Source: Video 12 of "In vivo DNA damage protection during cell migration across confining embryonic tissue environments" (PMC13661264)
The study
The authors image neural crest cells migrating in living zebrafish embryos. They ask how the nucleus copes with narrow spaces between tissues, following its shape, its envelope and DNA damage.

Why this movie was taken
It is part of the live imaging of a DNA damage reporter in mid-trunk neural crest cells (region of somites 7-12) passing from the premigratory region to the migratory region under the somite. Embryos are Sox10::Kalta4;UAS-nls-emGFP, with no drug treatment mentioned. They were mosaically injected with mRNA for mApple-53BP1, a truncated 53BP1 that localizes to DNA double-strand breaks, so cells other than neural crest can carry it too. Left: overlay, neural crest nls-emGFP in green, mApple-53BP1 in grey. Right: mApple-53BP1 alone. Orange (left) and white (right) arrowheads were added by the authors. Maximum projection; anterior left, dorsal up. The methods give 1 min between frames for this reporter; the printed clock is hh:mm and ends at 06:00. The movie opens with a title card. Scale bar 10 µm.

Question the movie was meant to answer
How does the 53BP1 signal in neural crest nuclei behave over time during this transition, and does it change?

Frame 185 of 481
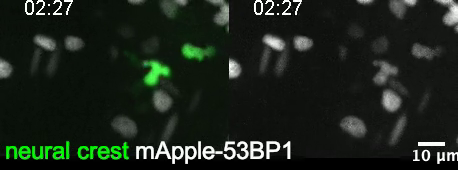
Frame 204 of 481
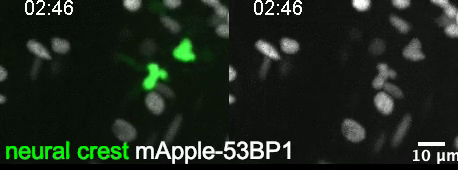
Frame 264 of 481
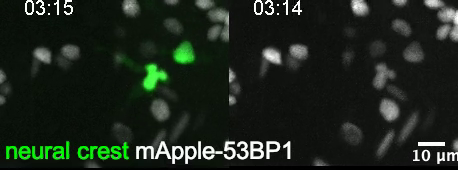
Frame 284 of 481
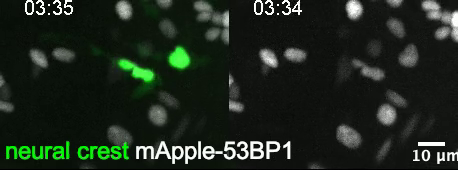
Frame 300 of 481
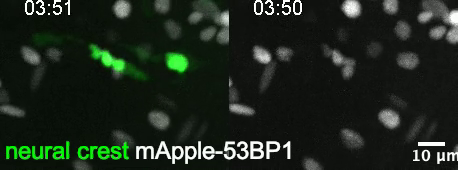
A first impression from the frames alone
Crest cells appear to queue: each advances only after the cell ahead has left the site. Seen: the second nucleus waits posteriorly from about 02:33 to 04:16 while the first occupies the junction. The first nucleus leaves from about 03:35, and its tail thins by 04:07-04:15. The second cell's new process is visible in the vacated region by then, and its nucleus follows at 04:37-04:42. After the second nucleus slides ventrally at about 05:17-05:22, a third nucleus moves in and stops just dorsal to the trailing wedge. Inference: occupancy of the gap, contact inhibition, or a signal from the departing rear may gate entry, producing single-file passage. Two hand-overs could be coincidence.

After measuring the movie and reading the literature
One crest cell replaces another at a gap
In one event in one zebrafish movie, a neural crest cell backs out of a narrow entry site and a neighbour's nucleus moves in about 45 minutes after the site is clear; the neighbour seems to have begun reaching forward about 15 minutes before the first nucleus left, and whether the empty space mattered is untested.

The test that would decide this, removing or stalling the front cell, cannot be run on these movies. What remains is order and timing, from one event.

Of the two hand-overs the first reader described, one holds. Cell 2's nucleus waits behind the junction from 02:32 to 04:16 while cell 1's occupies it. Cell 1 starts to leave at 03:31-03:33, the junction is clear of bright signal by 03:53, and cell 2's nucleus jumps in at 04:37-04:39. The second does not hold: cell 2 slid only 3-4.5 um, its trailing wedge stayed, and cell 3 moved to a previously empty spot about 10 um dorsal without entering.

Two details change the meaning. Cell 1 did not go through: it withdrew anterodorsally, about 37 um net of drift, and stayed dorsal. This is replacement, not procession. And cell 2's anterior process had grown from 5-13 px to 27-33 px by 03:18-03:24, before cell 1's nucleus moved. Against that, most of the growth in process area came with or after the departure, and the ventral process into the vacated spot appeared only after clearance. The front half of the queue idea is thus weakened, not excluded.

In the other five movies gating could not be tested. Nuclei pass in turn in the Video 5 control and the left segment of Video 3, as a queue or any chain would give. In that Video 3 segment a nucleus stayed at the open mouth for over an hour and a faint different one entered, so free space was not sufficient there. Video 7 shows a trailing cell that does not enter. Withdrawal and replacement was seen in none.

Cell 2 might have driven cell 1 out. Its extension and a partly reversed retraction of cell 1's facing lobe come before departure, but a dark gap separates them, they had been neighbours for about 45 minutes, and n is one.

The source paper calls the cells a chain and uses this movie for 53BP1 foci; I found no entry timing in the passages read, and its Fig. 5c and Extended Data Fig. 5 were not available as images. Richardson et al. 2016 (PMC4893160, opened) already report single-cell chains, protrusion collapse on contact, followers protruding into ablated space, and replacement of stalled leaders. Alhashem et al. 2022 model volume exclusion and contact inhibition. Single-file passage is known; only one spontaneous withdrawal and replacement is left, and that is thin.

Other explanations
The four alternatives and the best account are given as shares of 100%.
A. Strict vacancy gate, about 15%. FOR: nuclear order fits here (1 of 1) and in V5 control and V3 left; the ventral process appears only after clearance; published ablation makes the first follower protrude into the free space. AGAINST: the anterior process starts about 15 min early; nuclear entry lags clearance by about 45 min; the second hand-over fails; in V3 left a bright nucleus stays at the mouth for over an hour after the leader descends, and a faint different one enters, so vacancy was not sufficient in that segment.
B. Cell 2 makes cell 1 retreat by contact, about 15%. FOR: cell 2's process lengthens at 261-270; cell 1's facing lobe edge goes from x=168 to 160 at 266-270 and is 160-162 from about 274; cell 1 leaves away from cell 2. AGAINST: the lobe returns to 168 at frame 272; a dark gap remains between the cells; nuclei were a few um apart for about 45 min without effect; n=1.
C. Coincidence of independently moving cells, about 12%. FOR: n=1 and long lags. AGAINST: nothing specific; no null model was run.
D. Artefact, about 3%. FOR: projection hides depth, and rising GFP could make a process easier to see. AGAINST: references drift only a few px, freezes were excluded, and the process more than doubles within about 9 min.

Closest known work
Nearest: PMC4893160 (Richardson 2016, opened). Same: zebrafish trunk crest enters the medial pathway as single-cell chains, protrusions collapse on contact, movement is saltatory, followers protrude into space freed by leader ablation, and 3 leaders that stalled 285-435 min before division were replaced by premigratory cells. Differs: here the first cell withdraws alive, with no division noticed in the frames viewed. Left as new: only one spontaneous withdrawal followed by replacement.
PMC9129880 (Alhashem 2022, opened). Same: single file, volume exclusion, contact inhibition and leader-follower repulsion in a model; under Notch inhibition leaders are overtaken and some cells turn anterior or posterior. Differs: that is under perturbation and at the neural tube/notochord boundary.
PMC9214262, PMC5536867 and PMC4552721: listed, not opened; leader/follower fate and contact inhibition.

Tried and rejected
Intensity-weighted tracking of reference nuclei jumped to other objects and was replaced by segmentation with nearest-neighbour linking, which gives references only from frame 264 on, so drift before that was not measured. A close-pair count in V14 was discarded: its median distance, 4.8 um, is below a nuclear diameter, so it counts lobes of one nucleus. V6 was not scored (mixed depths, many cells), nor the V5 spt panel. Process lengths of 5-13 px lie near the halo of the bright nucleus, so only the later rise is used. Not run: a null model for the order of events, other process thresholds, process-versus-departure timing in the other movies. Cannot be run: ablation or stalling of the front cell. I withdrew my earlier verdict of "not supported", the claim of about three hours at the site (about 2.5 h by), and the overlapping probabilities.

